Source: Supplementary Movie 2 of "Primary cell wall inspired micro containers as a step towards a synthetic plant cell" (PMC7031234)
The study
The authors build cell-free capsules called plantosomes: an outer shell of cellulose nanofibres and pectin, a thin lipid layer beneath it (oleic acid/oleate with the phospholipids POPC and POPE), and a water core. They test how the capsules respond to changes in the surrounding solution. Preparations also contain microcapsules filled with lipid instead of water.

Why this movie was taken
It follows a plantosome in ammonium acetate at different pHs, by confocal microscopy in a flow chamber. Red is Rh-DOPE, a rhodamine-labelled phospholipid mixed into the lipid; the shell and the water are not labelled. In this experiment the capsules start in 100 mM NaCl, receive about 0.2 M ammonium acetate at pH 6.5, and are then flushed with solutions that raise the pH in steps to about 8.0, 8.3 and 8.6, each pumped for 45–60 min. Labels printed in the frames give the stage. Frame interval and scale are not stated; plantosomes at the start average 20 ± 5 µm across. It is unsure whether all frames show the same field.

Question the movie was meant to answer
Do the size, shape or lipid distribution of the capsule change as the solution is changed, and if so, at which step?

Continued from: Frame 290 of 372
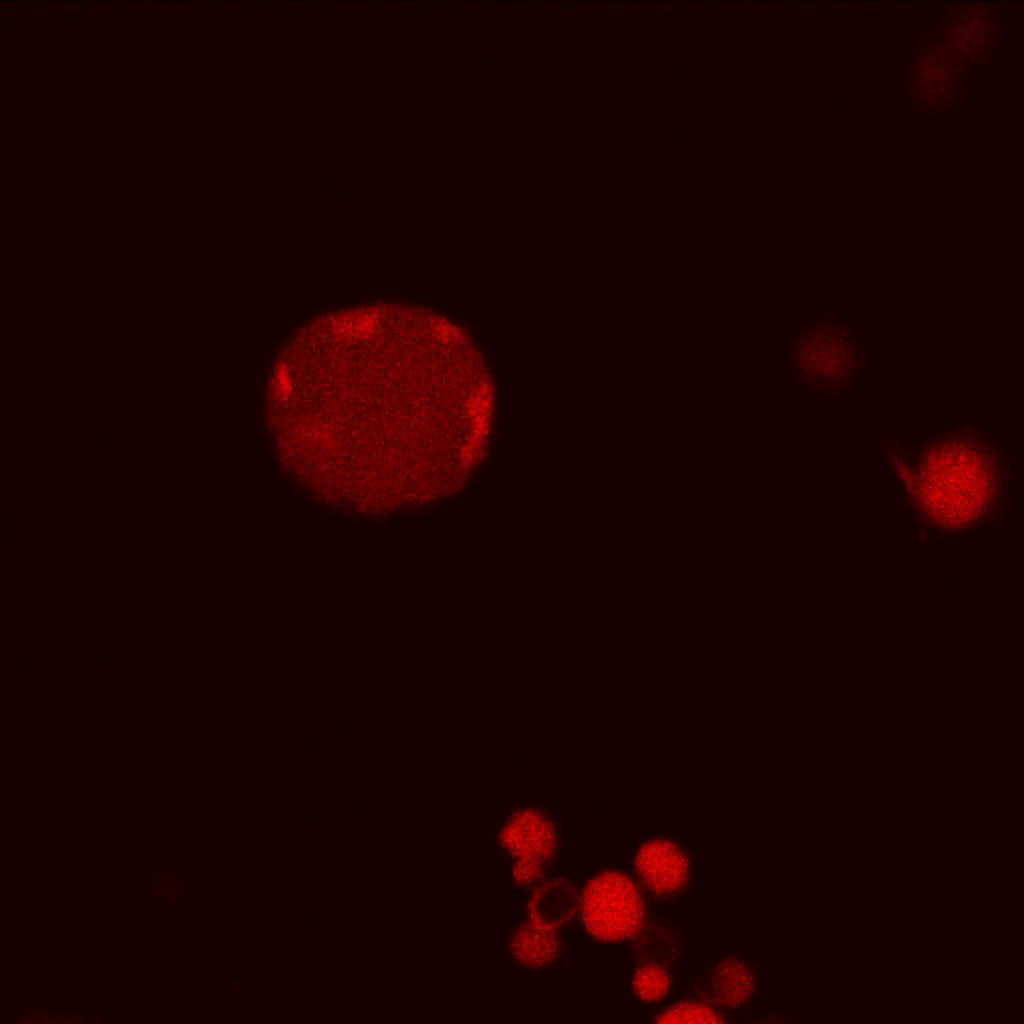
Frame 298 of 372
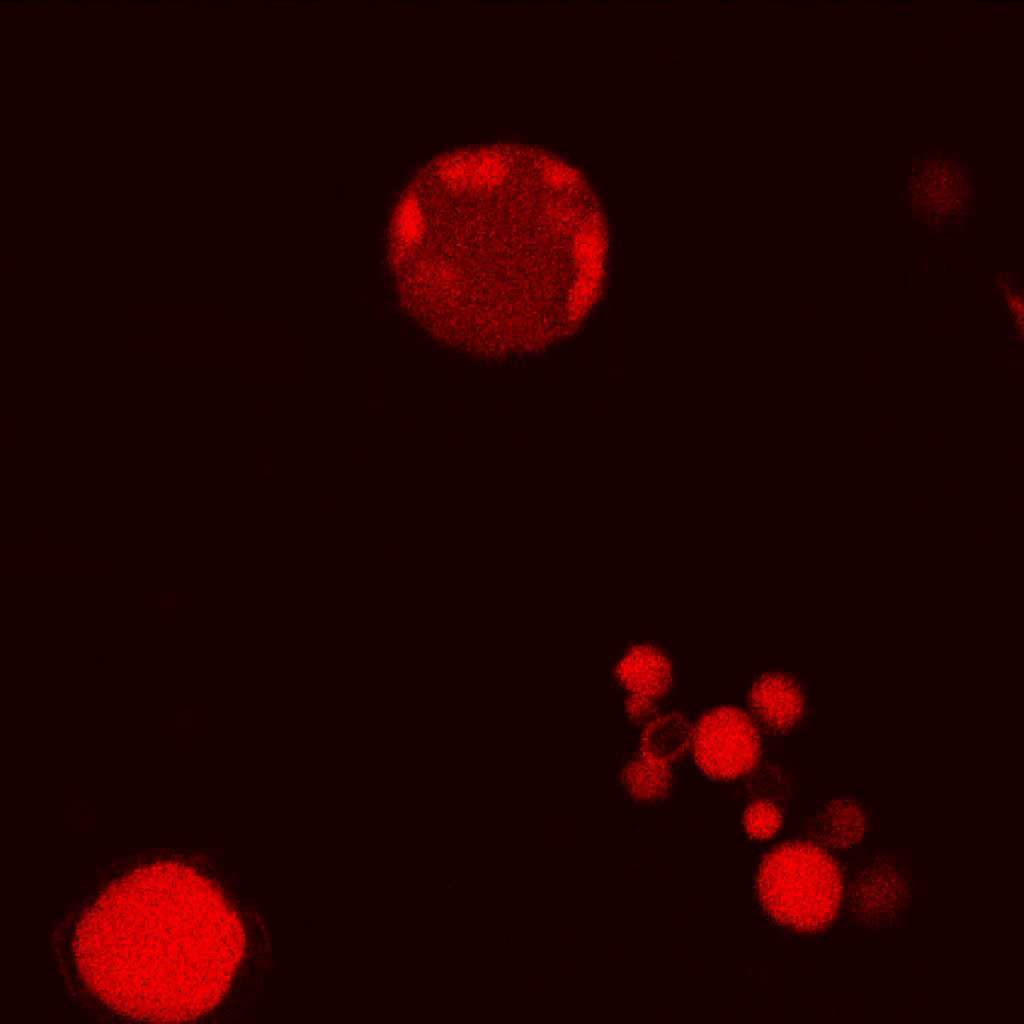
The lipid keeps demixing inside the plantosome while its swelling pauses. The Rh-DOPE-rich patches at the periphery thicken inward into lens-like deposits as the space between them dims relative to the rest, so lipid is probably leaving the dilute interior and collecting in a denser phase. The whole field brightens once at the start, so only these relative changes carry meaning. Much of this happens before the field slides, and the patches keep their order and orientation through the slide, so movement did not create them. Their fixed places suggest that they cling to the unlabelled shell or a film on it, rather than floating freely. They do not join into the original closed rim, and the interior still holds label, so separation is incomplete.

The section stays constant until the slide and then narrows by about 4% in a single frame, so this narrowing is more likely a change of view or tilt than the shell relaxing.

A large, lipid-filled body that slides into view has a faint Rh-DOPE line outside it, across a dark gap. This may be lipid held on a shell that has parted from its filling, but how it formed was not seen.

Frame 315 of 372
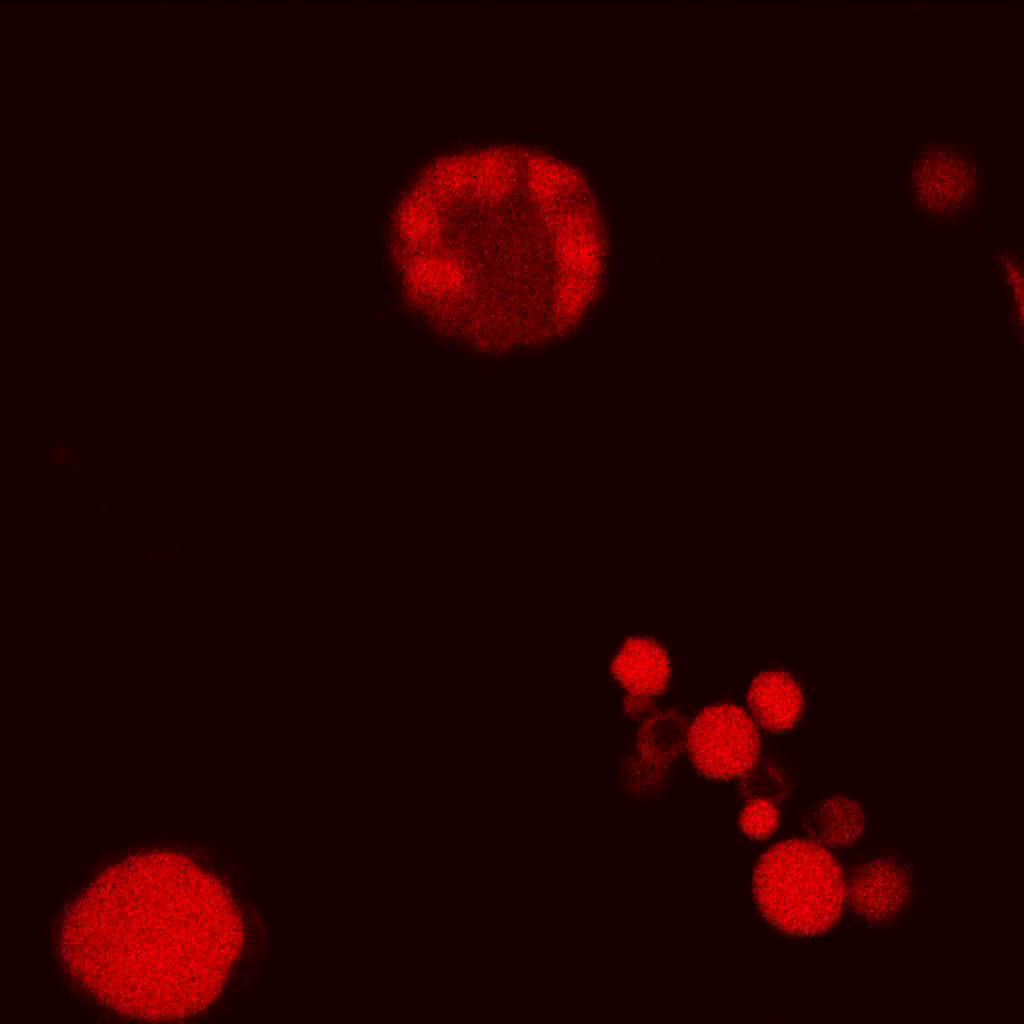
Lipid continues to separate from the watery core, while swelling of the plantosome stays paused. The Rh-DOPE-rich deposits gradually thicken inward and spread toward one another, forming an almost continuous, lobed band around much of the periphery and leaving a darker core. One side remains lipid-poor, and a narrow dim cleft still divides neighbouring deposits, so this is not the original thin rim restored. Probably denser lipid domains are growing from the dilute phase and coalescing slowly. A small focus change at the end, when some neighbours sharpen and others fade, may exaggerate the last brightening and slight shortening, but not the earlier growth.

The lipid-filled bodies keep swelling as the plantosome pauses. The largest filled body widens by about 6–7%, closing most of the gap to its faint outer line on one side and becoming more angular. Hydrating lipid is probably expanding back against a stiff shell.

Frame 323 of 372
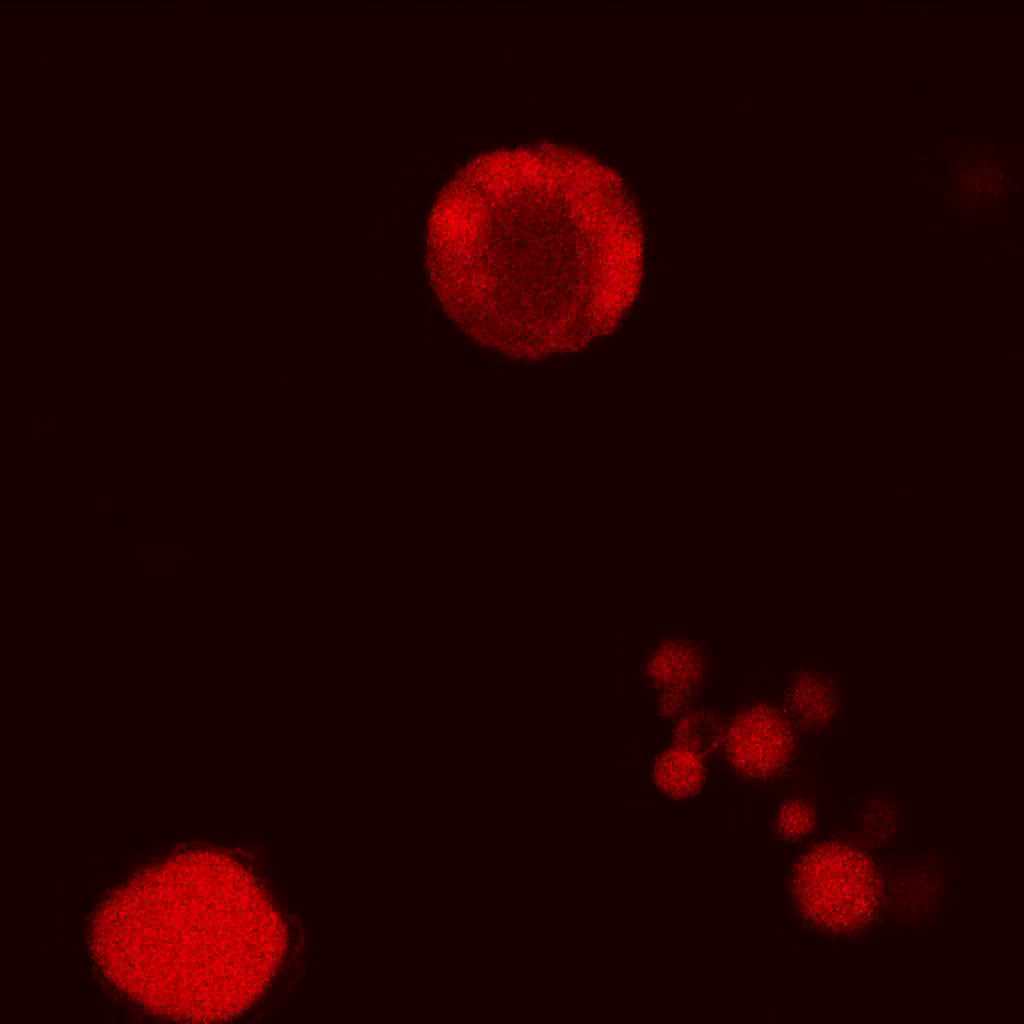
The lipid deposits merge into a more continuous ring around a rounder, watery core, though part of this is a new view. Early on, some bodies in the cluster fade while one beside the ring-like capsule sharpens, so the focal plane has shifted. That could account for much of the abrupt loss of lobes and the section's roughly 6% lengthening. With the view then fairly steady, the lobes still blend slowly and the cleft between them fades, which fits fluid lipid domains coalescing and smoothing their boundary with the core. The band remains broad and uneven, weakest on the formerly lipid-poor side, and the core still holds some Rh-DOPE, so this is not the original thin rim.

On that lipid-poor side, a thin curved Rh-DOPE line now marks the edge of the core, with a dimmer zone between it and the outline. The core is therefore probably bounded by a continuous lipid film, with a dilute lipid or watery layer outside it, rather than grading smoothly into the band.

The largest lipid-filled body keeps widening gradually, by about 5%, and becomes more angular, while faint, crinkled label persists just outside it. Its hydrating lipid is probably pressing unevenly against a stiff shell, whereas the plantosome's width has nearly stopped changing.

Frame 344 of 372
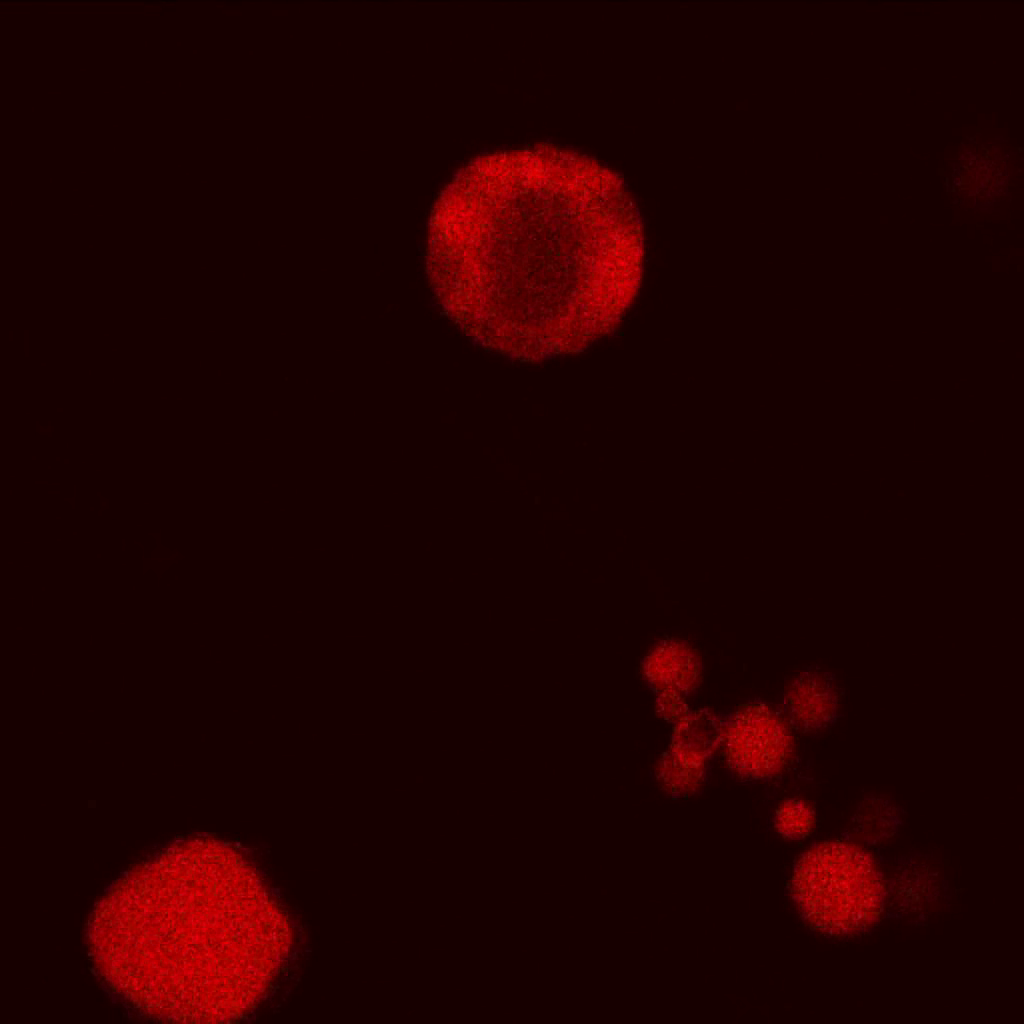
The plantosome has nearly stopped changing size, while its lipid keeps evening out inside a constant outline. Its section stays within about 1% in both directions. Rh-DOPE strengthens along the formerly lipid-poor side, and the bright patches blend into a broad band around a dimmer core. Fluid lipid is probably still spreading and coalescing around the periphery. The core still holds label and does not regrow, so the original thin rim is not being restored. The steady size suggests that shell tension now balances the swelling, or that water uptake has ended.

The largest lipid-filled body is still expanding: it widens by about 5% and bulges into a blunter diamond, closing the gap to the crinkled outer label at its top. This supports hydrating lipid pressing against a shell that yields unevenly. In the cluster, the ring-like capsule and the bodies above it sharpen while the one below fades, so slight tilting or focus drift could contribute to the plantosome's smoother look, though its outline holds steady.

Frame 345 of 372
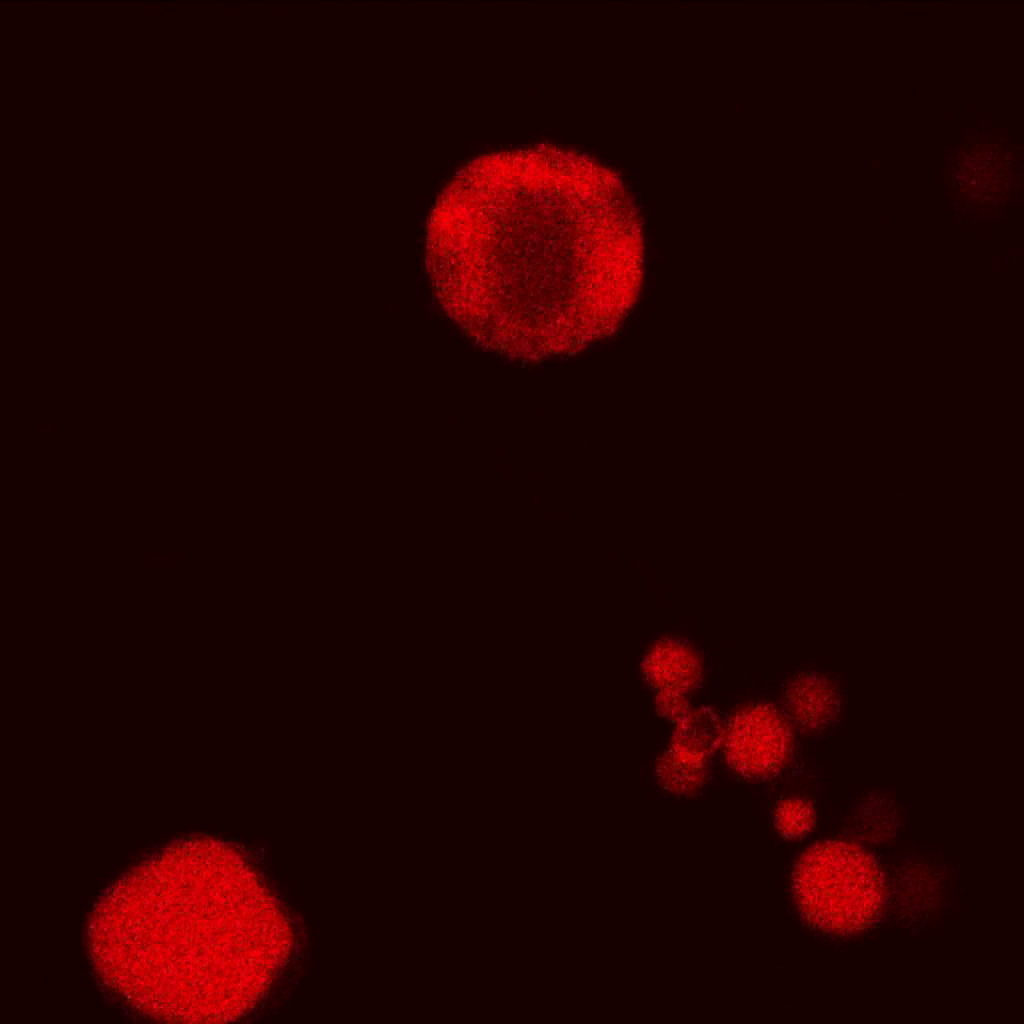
The plantosome does not change measurably over this single step: its outline keeps the same size and small edge irregularities, and a broad, uneven Rh-DOPE band still surrounds a dimmer core that holds some label. Everything in the field brightens together, including the neighbouring bodies, so the bright patches on opposite flanks stand out more without any new demixing; relative to the rest of the capsule, band and core keep the same proportions.

The persistence of those patches does show that the lipid has not become uniform. The band is probably a viscous, hydrated lipid phase that evens out over many frames, perhaps slowed by clinging to the unseen shell. The unchanged outline fits the idea that swelling is balanced by shell tension or has ended, though one step cannot test it.

The largest lipid-filled body also keeps its blunt diamond shape, so its slow expansion is not resolvable here. The ring-like capsule in the cluster looks slightly rounder, probably from a small tilt or focus change.

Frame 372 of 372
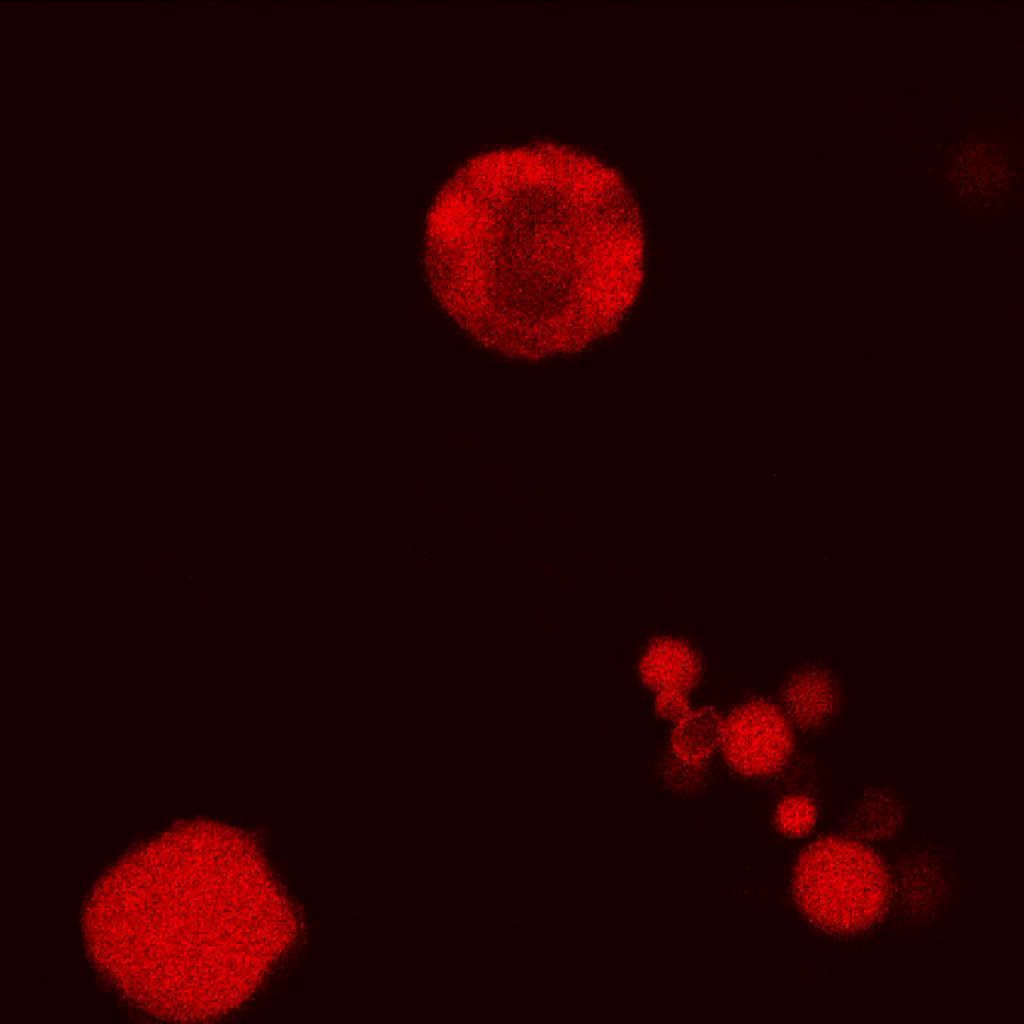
The plantosome ends the pH 8.6 step at a nearly constant size, its lipid still rearranging inside. Its section changes by only about 1%, but the dark core is gradually invaded: over roughly the last fifteen frames a Rh-DOPE-bearing patch grows from one side of the band into the middle, until that part is about as bright as the capsule's average, while lipid-poor pockets persist on both flanks beside the bright deposits. The earlier idea of steady evening-out therefore needs revising. Probably hydrated lipid and water domains are still rearranging, or lipid is moving in from above or below. The body beneath the ring-like capsule fades, so slight focus drift could contribute.

The largest lipid-filled body widens by about another 5%, meeting more of its faint outer line, and some cluster bodies grow slightly, so lipid hydration probably continues there.

Overall, the visible sequence is buckling and thickening of the lipid layer at pH 8.0, lipid filling at 8.3 with slow swelling towards its end, then strong swelling and demixing at 8.6. This fits oleate ionisation driving lipid hydration within a yielding shell, but lags between steps, view changes and the unlabelled shell leave the mechanism inferred. The original thin rim and clear core never return.

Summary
The plantosome couples a fluid, pH-sensitive lipid layer to a stiffer cellulose–pectin shell around water. It starts round, with a closed Rh-DOPE rim and clear core (frame 1), and has the same diameter after ammonium acetate at pH 6.5 (single stills, by frame 34). At pH 8.0 it appears to buckle inward (about 48–65), rounds up to its starting diameter (by 82), then becomes egg-shaped (85) and stays so. There its section is about a sixth smaller than at the start, the lipid band almost twice as wide as just before buckling and the clear core about half its starting area (by 132). During pH 8.3 (label from 140), the core rounds and contracts (182–203) and then closes (by 232), while the outline first holds and then grows slowly. Swelling accelerates around the pH 8.6 label (242) and lasts until about 290. The section ends about 1.25 times the starting diameter, if it is the same capsule at the same magnification. Lipid separates into peripheral deposits around a dimmer core (287–372). Probably, ionising oleate lets the lipid take up water and swell within a yielding shell, after earlier osmotic water loss. Frames carry a 240× playback label but no clock; about 100–130 frames per 45–60 min step suggests roughly half a minute per frame, if nothing was cut.

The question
Yes for the order, not for the cause. Shape changes first at pH 8.0 (48–92), and the lipid band already thickens there; the smaller section suggests shrinkage, but an oblique cut could mimic it. Lipid distribution changes most clearly at pH 8.3, when the water core is replaced by lipid-bearing material (182–232). Size starts to increase slowly late in pH 8.3 (from about 205) and clearly at pH 8.6 (242–290), and the lipid then becomes patchy (287–372). Acetate at pH 6.5 causes no lasting size change, though continuity of the capsule there is uncertain. Responses lag, pH and exposure time rise together, and there is one main capsule, no constant-pH control and only single optical sections. Field slides, changes of view (notably at 83, 233 and 315–317) and field-wide brightness steps (92, 182, 203, 239, 269, 291, 345) limit intensity readings, and the unlabelled shell leaves volume and shell behaviour unmeasured.

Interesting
1. The dent at pH 8.0 disappears without a solution change (59–82). Permeating ammonia and acetic acid may have relieved osmotic water loss. Confidence is low to moderate, since rolling or focus could mimic recovery, and the capsule deforms again at once. Repeat with z-stacks, a labelled shell and an impermeant buffer at matched osmolarity, where the dent should persist.

2. The core becomes round inside a ragged, almost unchanged outline, then closes from one side (182–232). This suggests lipid detaching mechanically from the shell and absorbing core water. Oleic acid alone forms vesicles from about pH 8.2 [PMC12786916], so packed vesicles are a plausible filling, though phospholipids will shift that limit. Confidence is moderate for decoupling, low for absorption. Label shell and core water separately, and use X-ray scattering to identify the lipid phase.

3. Lens-like deposits keep their places through a slide (290–298), a thin lipid line later outlines the core (about 317–325), and the large lipid-filled body widens by about a fifth into a diamond against a faint outer line (298–372). Lipid may cling to shell sites, and shells may yield unevenly. The same study's movie of oleic-acid-filled capsules shows walls expanding in alkali and remaining as empty shells, which supports a yielding wall. Confidence is moderate for swelling, low for adhesion. Combine shell staining with photobleaching recovery, and lower the pH to test reversibility.

